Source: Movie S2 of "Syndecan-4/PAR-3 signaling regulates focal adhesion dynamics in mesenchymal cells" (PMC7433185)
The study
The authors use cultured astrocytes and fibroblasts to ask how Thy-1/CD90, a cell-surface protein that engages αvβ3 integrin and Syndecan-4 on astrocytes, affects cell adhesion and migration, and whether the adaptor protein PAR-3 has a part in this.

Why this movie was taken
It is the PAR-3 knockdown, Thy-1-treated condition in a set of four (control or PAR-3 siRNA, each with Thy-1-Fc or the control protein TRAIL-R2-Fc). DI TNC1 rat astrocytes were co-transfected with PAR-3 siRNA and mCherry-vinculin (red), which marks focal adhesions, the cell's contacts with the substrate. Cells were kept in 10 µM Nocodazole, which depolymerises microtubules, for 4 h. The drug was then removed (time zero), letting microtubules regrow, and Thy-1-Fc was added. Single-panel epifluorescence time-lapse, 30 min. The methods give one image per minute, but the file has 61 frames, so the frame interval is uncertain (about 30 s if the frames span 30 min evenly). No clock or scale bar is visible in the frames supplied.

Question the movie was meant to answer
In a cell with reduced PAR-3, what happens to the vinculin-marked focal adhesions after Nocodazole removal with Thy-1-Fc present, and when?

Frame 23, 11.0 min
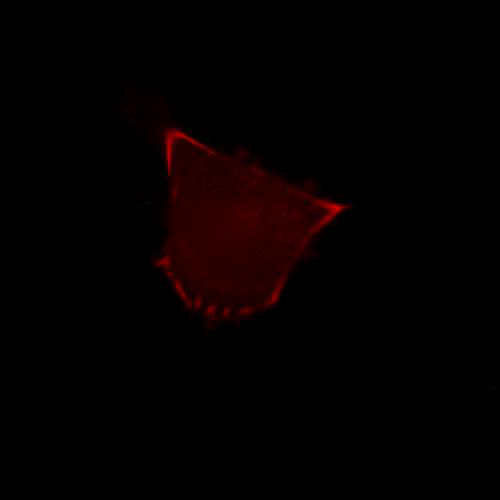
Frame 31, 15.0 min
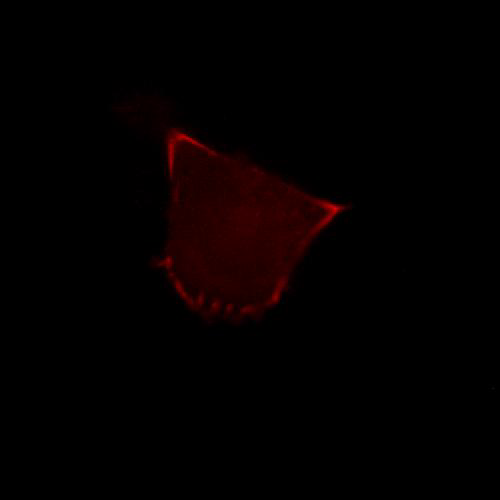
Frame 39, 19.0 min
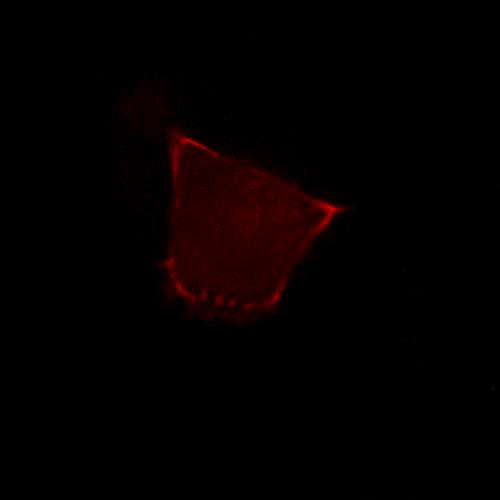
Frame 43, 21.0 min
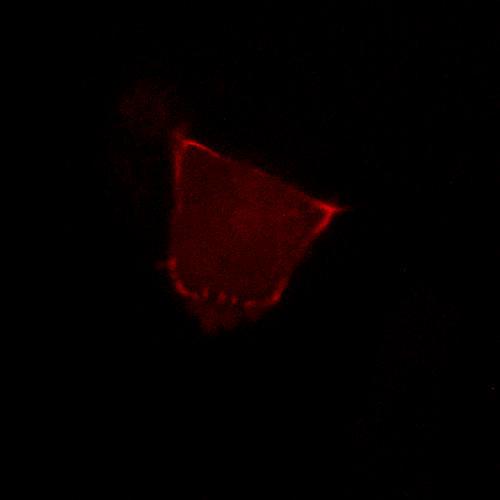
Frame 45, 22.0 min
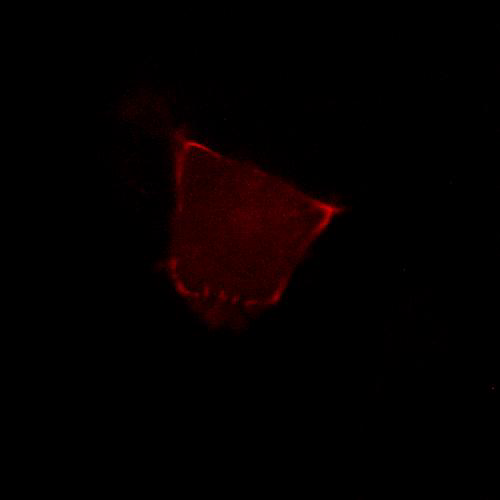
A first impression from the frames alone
Edge retraction is uncoupled from adhesion disassembly: adhesions slide for over 10 min before any clear loss. Seen: by 15 min the short adhesions and the blunter corner move inward while vinculin stays clustered. Clear fading at the blunter corner comes only around 26 min, and the short adhesions keep their row to the end. Established: after nocodazole washout, adhesions in fibroblasts usually disassemble within about 15 min. Inference: with PAR-3 reduced, Thy-1-driven contraction may still occur while the release step is missing or slow, so adhesions are dragged. PAR-3 would then act on release rather than on the pull. This is one cell, knockdown is not visible, and the frame interval is uncertain.

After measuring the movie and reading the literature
Adhesions slide inward before they fade
In one PAR-3-depleted astrocyte, small attachment spots creep inward for over ten minutes while still bright, but in the one matching Thy-1 control cell adhesions also slide, and start earlier, so one cell per condition cannot show that PAR-3 acts on release rather than on pulling.

In this one PAR-3-depleted, Thy-1-treated astrocyte, 4 of 4 short adhesions on the rounded side creep inward while still marked by vinculin. They start at frames 16-23 and end 23-38 px from their origin. Two of the four fall below half local contrast, at frames 56 and 60, and two do not. A neighbouring adhesion that moves only 5.5 px rules out drift. The row straightens onto the line between two near-fixed adhesions, which looks like a shortening contractile arc. Actin and myosin were not imaged, so the cause is inferred.

Two parts of the first description are corrected. The rounded margin does not retract: blebs fill the space the adhesions leave. The late fading of the blunter corner is at least partly lift-off or blur: its rim widens about threefold while another adhesion stays sharp. Black-level clipping makes absolute intensity unsafe.

The claim that PAR-3 acts on release and not on the pull needs more cells, rescue and traction imaging, none of which can be had here. The test I could run does not help it. In 1 of 1 control siRNA + Thy-1 cell, kymographs show adhesion features sliding tens of px while bright, so sliding before loss is not specific to knockdown. Sliding starts earlier in that control (frames 6, 10, 11 versus 17-48 in jump-free tracks), so the pull differs too. My first comparison suggested a longer slide-to-loss lag in the knockdown cell, but most control tracks contain jumps. Restricted to jump-free tracks, lags are 36 and 37 frames here and 32 in the single usable control adhesion, and peak speeds are not distinguishable. I therefore withdraw both the lag and the speed comparison. Sliding is absent in control + TRAIL (0 of 18 tracks) and modest in siPAR-3 + TRAIL (3 of 13), where adhesions also fade in place.

The source paper reports and plots the late loss, 22 versus 8 min. I found no report of sliding in the passages read or in Figs. 2, 3, 4 and 6. Sliding before disassembly is already established: in HT1080 cells, microtubule targeting drives inward sliding and then disassembly through GEF-H1 and ROCK, and sliding without disassembly is anticipated. What remains is a description in a new cell context from one cell.

Verdict: the sliding is real, of a known kind, and its mechanistic reading is not supported. A side note: the text cites Movie S3 among PAR-3-silenced cells although its legend says control siRNA, and that movie shows half-loss in 0 of 31 tracks, against the 20 min plotted for that condition.

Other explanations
1) PAR-3 acts on release and not on pull (first reader), about 10%. For: adhesions persist while sliding, and unfiltered lags are longer than control. Against: sliding starts later here than in control, so the pull also differs; the lag difference does not survive jump filtering; one cell, no rescue.
2) Cell-to-cell variation, or light- or health-related contraction and blebbing unrelated to PAR-3, about 23%. For: blebs from frame 1, one cell per condition, very different starting shapes. Against: the control + TRAIL cell stays stationary, 0 of 18 jump-free tracks slide >=10 px, although exposure settings are unknown.
3) Drift or focus alone makes the slide, about 2%. Against: near-fixed lower-right adhesion that stays sharp. Focus or lift-off does explain part of the corner's fading.
4) Treadmilling instead of bodily dragging: cannot be separated with vinculin alone; compatible with the best explanation.

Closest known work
PMC11217342 (opened), nearest: local microtubule targeting with optogenetic KANK1 causes inward adhesion sliding then disassembly, needing GEF-H1, ROCK and FAK; it says sliding may occur without disassembly. Same: microtubule-linked sliding before vinculin loss. Differs: HT1080 cells, single illuminated adhesions, no Thy-1 or PAR-3.
PMC12642665 (opened; preprint): model in which disassembling adhesions backslide by treadmilling.
PMC10720913 (opened; review by the source group): Thy-1 first raises RhoA/ROCK contraction, later PAR-3/Tiam1/Rac1 is proposed to allow disassembly; no sliding data in passages read.
PMC7433185 (source, opened): delayed loss, no sliding found.
PMC7399486, PMC4272306 (abstracts only): microtubule loss raises RhoA-driven contractility.
Left as new: only the description of sliding in this astrocyte, Thy-1 and PAR-3 setting, in one cell.

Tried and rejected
Withdrawn after re-test: 'about three times slower' and the lag comparison, because only 6 of 55 control tracks, and 9 of 17 here, are free of jumps. The apparent onset p value (0.02) compares tracks within single cells, so it says nothing about conditions. Also rejected: drift from the out-of-focus neighbour or the faint speck (unstable); absolute intensity, because of black-level clipping; bulk cell area, threshold-dependent late; one upper-right track that jumped; siPAR-3 + TRAIL half-loss counts, where adhesions fade in place as well as slide; an S4 tip measure cut off by its window.

